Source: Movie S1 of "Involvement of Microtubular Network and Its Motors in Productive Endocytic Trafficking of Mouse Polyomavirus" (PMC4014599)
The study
The authors add MPyV, a small non-enveloped DNA virus that replicates in the nucleus, to cultured mouse fibroblasts, and use live imaging, infectivity assays and electron microscopy to ask what part the cytoskeleton and its motors play in virus transport through the cytoplasm.

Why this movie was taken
It belongs to the first live-cell description of the virus in the cell. Swiss albino mouse 3T6 fibroblasts stably express EGFP-tagged alpha-tubulin (green, microtubules). The virions are labelled with Alexa Fluor 546 (red) and were added at 37°C, at about 100 to 1,000 particles per cell; no drug or motor inhibitor is mentioned for this movie. Two recordings are shown side by side; the matching figure says its frames come from two different cells at about 1 h after infection. Olympus IX81 CellR fluorescence microscope, one image every 3 s, 32 frames (about 1.5 min if all are consecutive). There is no scale bar or printed clock.

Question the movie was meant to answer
Do the virus particles move in living cells, and if so, how does their movement relate to the microtubules and in which direction do they go?

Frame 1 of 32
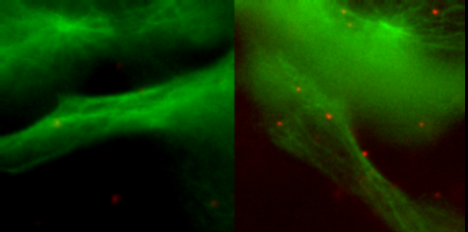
Mouse polyomavirus must carry its DNA from the fibroblast surface to the nucleus, and cytoplasm is too crowded for a roughly 45 nm capsid, or a vesicle holding one, to diffuse that far efficiently. From other work, the virus binds sialylated gangliosides, is taken up in vesicles and reaches the ER before nuclear entry. Microtubules could supply the route: in fibroblasts, minus ends mostly gather at the centrosome beside the nucleus and plus ends point outward, so dynein would carry cargo inward and most kinesins outward. The movie tests whether virions use these tracks, and which way.

About 1 h after infection, EGFP-tubulin shows an intact array. Microtubules converge on a bright focus, probably a centrosome, in the upper cell of each recording, and run as near-parallel bundles along narrow cell extensions; the smooth glow elsewhere is mostly out-of-focus tubulin in thicker cell bodies. Labelled virus forms sparse, separate spots, each possibly one virion or several in one endosome. One overlies the bundle in the left cell's extension and several overlie or border the extension on the right, while others lie over cell-free areas, probably stuck to the substrate. Overlap alone cannot show uptake or motor attachment; only movement along a filament would suggest that.

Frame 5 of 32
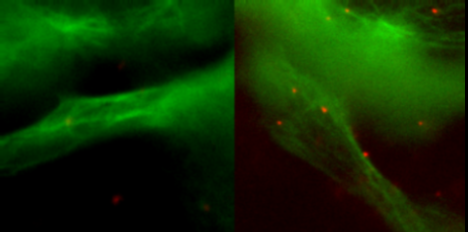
Some virions are now being carried through cytoplasm, probably by motors on microtubules, because different particles move independently while the one in the cell-free gap of the left recording holds its place, which rules out stage drift. Over about 12 s, the virus in the left cell's extension travels along the bundle toward the broader cell body, covering most of the distance in the first 3 s and then creeping. Such run-and-pause motion suits intermittent motor engagement better than free diffusion. Its brightening and fading probably reflect changes in focal depth.

In the right recording, a particle near the putative centrosome makes a small shift, pauses, then moves quickly away from it. If that focus holds the minus ends, this would be plus-end-directed, kinesin-like transport, though no filament is resolved beneath it. A virus in the extension below drifts slowly along the array, while others barely move. The left extension's bundles also bend and rearrange, so some displacement could be cargo riding on shifting microtubules.

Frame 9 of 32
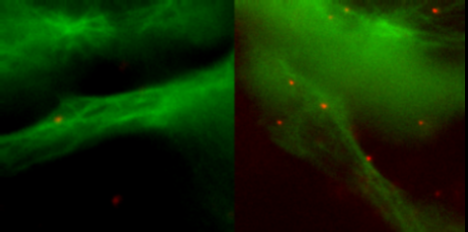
Virus transport is now clearly bidirectional, as expected when cargo switches between opposing motors or between microtubules of opposite polarity. In the left extension, the virion that had been heading toward the broader cell body reverses and over about 9 s moves back in small, uneven steps to roughly where it began, then nearly stops. It begins where two microtubule bundles diverge, but these splay and cross as it moves, so a filament switch or passive displacement also remains possible. A second virion, over the thin margin of the broader cell body, steps steadily away and reaches the field's edge, with no single filament resolved beneath it.

In the right recording, the particle near the putative centrosome runs back toward it within 3 s, then retreats over the next 9 s almost to its starting point. That makes pure kinesin transport too simple; dynein probably drives the inward runs. In the extension below, one virion creeps along the edge bundle toward the narrow part while two others shift toward the opposite, broad end. Several neighbours stay put, so stage drift cannot explain this, though local cytoplasmic or microtubule movement could contribute to the slow shifts.

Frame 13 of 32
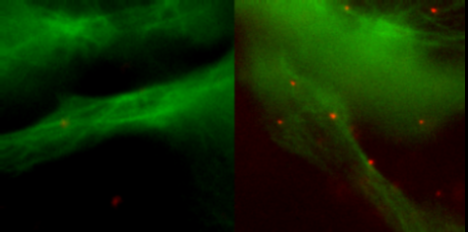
Microtubule-linked transport continues as short, particle-specific runs broken by stalls. In the right recording's extension, a virion that had been drifting toward the broad end reverses and advances along the edge bundle toward the narrower part, covering most of its path in about 6 s and then nearly stopping, while another farther along shifts much less and neighbours barely move. That reversal and run suit opposing motors on one cargo or a switch of filament, although both virions slow together, so shared bundle movement may contribute. The motor stays unidentified because filament polarity in this extension is unknown.

Near the putative centrosome, the mobile particle again runs inward for 3 s and meets a stationary neighbour, then veers away toward the field's edge; only one spot remains afterward. It probably left view, but co-entry into one endosome is not excluded.

The left virion wanders near the extension's margin, then jumps sideways onto a resolved bundle and dims. This could be track capture or a depth change, but shifting microtubules make either uncertain. It makes no sustained progress inward.

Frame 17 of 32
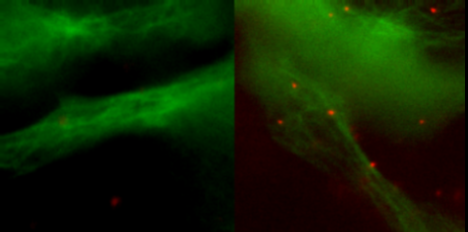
Virus transport in both extensions is mostly paused or very slow here, so motor-driven runs look brief against long periods of confinement. In the left extension, the virion makes only small back-and-forth excursions over about 12 s with no net progress, even after its sideways jump onto the bundle. That weakens productive track capture; it is probably tethered or in a tug-of-war, while its sharpening and blurring suggest movement in depth.

In the right extension, two virions along the same edge creep in opposite directions, one toward the narrow part and the other toward the broad end. Rigid sliding of one bundle cannot explain both, although separate filaments shifting, or opposing motors, could.

Near the putative centrosome, a particle enters at the field's edge and within 3 s moves deeper into the cell, ending level with the stationary virion but a clear gap away from it. It is probably the one lost earlier, which favours temporary exit over co-entry into one endosome, though its identity is uncertain. Its path runs across the direction of the focus rather than toward it, so this step cannot be assigned to dynein or kinesin.

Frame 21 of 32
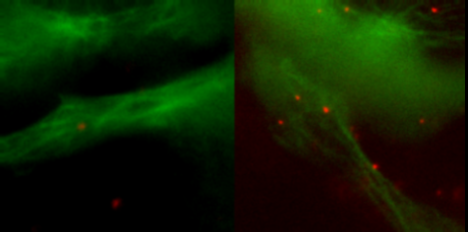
Confinement gives way to renewed, step-like movement, so the stalled virions were probably held temporarily rather than permanently anchored. In the left extension, the virion barely moves for about 6 s, then jumps within one 3 s interval toward the broader cell body and the opposite margin, and stops again. Its path cuts obliquely across the bundles, which rearrange around it at the same time, so this could be a switch to an unresolved filament or a tug from a bending bundle; it is weak evidence for dynein-driven transport.

In the right extension, one virion steps toward the narrow part, pauses about 6 s, then steps again, while its edge neighbour creeps the opposite way, bringing the two closer. A virion farther along creeps deeper into the narrow part and another stays put, so drift of the whole extension cannot explain the pattern. The mobile particle near the putative centrosome zigzags away from its stationary neighbour and from the focus, as expected of plus-end-directed transport if minus ends gather there. Transport remains bidirectional, and because no nucleus is located in either recording, none of these steps can be counted as delivery toward it.

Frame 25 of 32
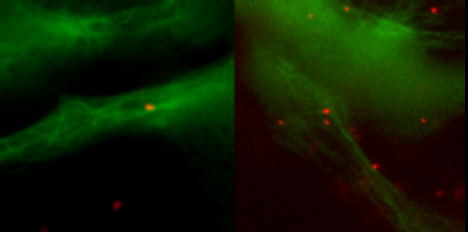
The virion in the left extension now makes the clearest directed run so far. Over 12 s it advances toward the broader cell body at every 3 s step, moving fast for 6 s, slowing, then picking up again without reversing. Its path follows the bundles through the site where they fork and reconverge. The microtubules behind it buckle into arches, but that mostly sideways motion is a poor match for such a long lengthwise displacement, so motor transport is now the better explanation. If minus ends lie in the cell body, dynein is the likely driver, though neither this cell's centrosome nor its filament polarity is visible. The earlier stall was therefore reversible.

In the right extension, a virion travels toward a nearly stationary neighbour, curves past it and stays separate, so contact does not show fusion of carriers. Near the putative centrosome, the mobile particle pauses, then steps farther outward. The virion in the cell-free gap stays put, and overall transport remains bidirectional.

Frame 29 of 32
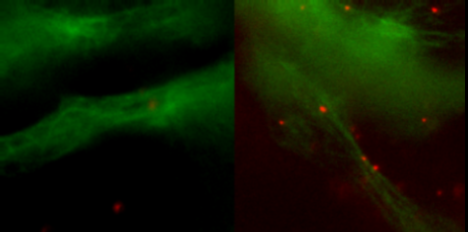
A virion in the right recording's extension now gives the strongest evidence for motor transport along microtubules. After lingering beside its neighbour, it leaps along the edge bundle within one 3 s interval, slows for 3 s, then advances again until it lies just short of a nearly stationary virion. That landmark stays put while the neighbour left behind creeps slightly the opposite way, so sliding of the whole bundle cannot explain the run. Kinesin or dynein could drive it, because filament polarity here is still unknown.

In the left extension, the directed run ends near the bundle fork: the virion slips back slightly, pauses, then edges forward and dims, probably as it shifts out of focus. The mobile particle near the putative centrosome creeps farther outward.

Another particle appears in the cell-free area, sweeps past the cell margin and disappears within about 9 s. With no resolved track beneath it, it is probably free virus in the medium, so speed alone does not identify motor transport.

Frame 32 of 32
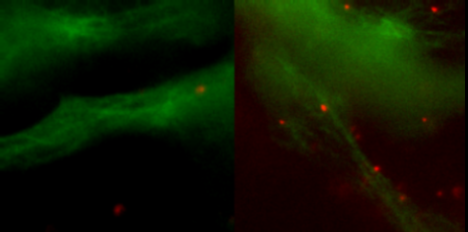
Virus transport in the left extension resumes, so the halt near the bundle fork was a pause rather than the end of the run. The virion makes its largest advance in the first 3 s, then slows over the next two steps without reversing, and passes the fork into the broader cell body. The surrounding bundles change shape only modestly and do not travel with it, which strengthens the case for motor transport. Dynein is likely if minus ends lie in that body, but filament polarity and nuclear arrival are not shown.

In the right extension, one virion meets its nearly stationary neighbour. They appear as one brighter spot for a single frame, then two again, with one moving rapidly onward along the array and then slowing. The arriving virion was about two-thirds as bright as its neighbour, and the one moving on is again the dimmer of the two while the spot left behind keeps its brightness, so passage without fusion is more likely than an exchange of places. A dimmer particle above, apparently the mobile one, leaves the field or focus. Overall, the movie supports intermittent, bidirectional microtubule-linked transport, but does not identify the motors or show whether virions travel inside endosomes.

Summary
Mouse polyomavirus crosses crowded cytoplasm probably as cargo hauled by motors along microtubules. In other work, polyomaviruses stay inside endosomes until they reach the ER [PMC7019765], so the moving spots are more likely virus-carrying vesicles than bare capsids, though no membrane is marked here. Over about 93 s, some labelled virions in two fibroblasts alternated between short runs and long stalls, while others barely moved. In the left extension, one virion stepped toward the broader cell body (0–12 s), reversed to about its starting point (12–24 s), stayed confined until about 54 s, then jumped toward the body within 3 s. It next ran along the bundles (60–72 s), paused near their fork, and travelled on into the broader body by 93 s. In the right recording, a particle near the putative centrosome shuttled toward and away from it, left view, and was probably the one that re-entered at about 45 s, drifted outward and disappeared. In the extension below, virions on the same edge crept in opposite directions (36–60 s). Another virion ran past one neighbour (60–72 s), then quickly along the edge bundle (75–84 s), and by 93 s had probably passed a second, nearly stationary virion. The microtubule array bent and rearranged but stayed largely intact. No virion was shown reaching a nucleus.

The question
The movie answers this partly. Virions clearly move in living cells, and movement is bidirectional: frames 1–9 show a step and its reversal on the left, and frames 5–13 show inward and outward steps near the putative centrosome. The longest runs follow microtubule bundles (frames 21–25 and 29–32 on the left, 26–32 on the right), and neighbouring virions or bundles do not travel with them, which argues against drift or bundle sliding. Single filaments are rarely resolved beneath the virus, so dependence on microtubules is supported but not proven. Inward versus outward is only partly assigned, because filament polarity and the nucleus are not visible in the extensions. A companion movie of the same study, at 3 h, shows many virus spots around the nucleus, so slow net inward delivery is plausible, but it is not seen here. The motors remain unidentified.

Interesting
First, microtubules in the left extension splayed and buckled into arches, near the stalled virion (frame 9) and behind the moving one (frame 25). Motors or cell contractility could cause this, and it may reposition cargo. I am sure of the bending, but not of any link to virus. Tracking bends with and without virus, or with myosin II inhibited, would test it.

Second, virions close together behaved differently: near the putative centrosome one shuttled while its neighbour held nearly still. They may occupy different compartments or differ in uptake. The contrast is clear, the cause a guess. Endosome markers and a surface-accessibility assay for uninternalised virus would help.

Third, one virion apparently passed a nearly stationary one without lasting fusion (frames 29–32). Separate tracks or carriers could allow this. Confidence is fairly good, because the dimmer virion arrived and the dimmer one moved on, but the two were not separable for one frame. Two-colour virions imaged faster, with a vesicle-membrane marker, would settle it.

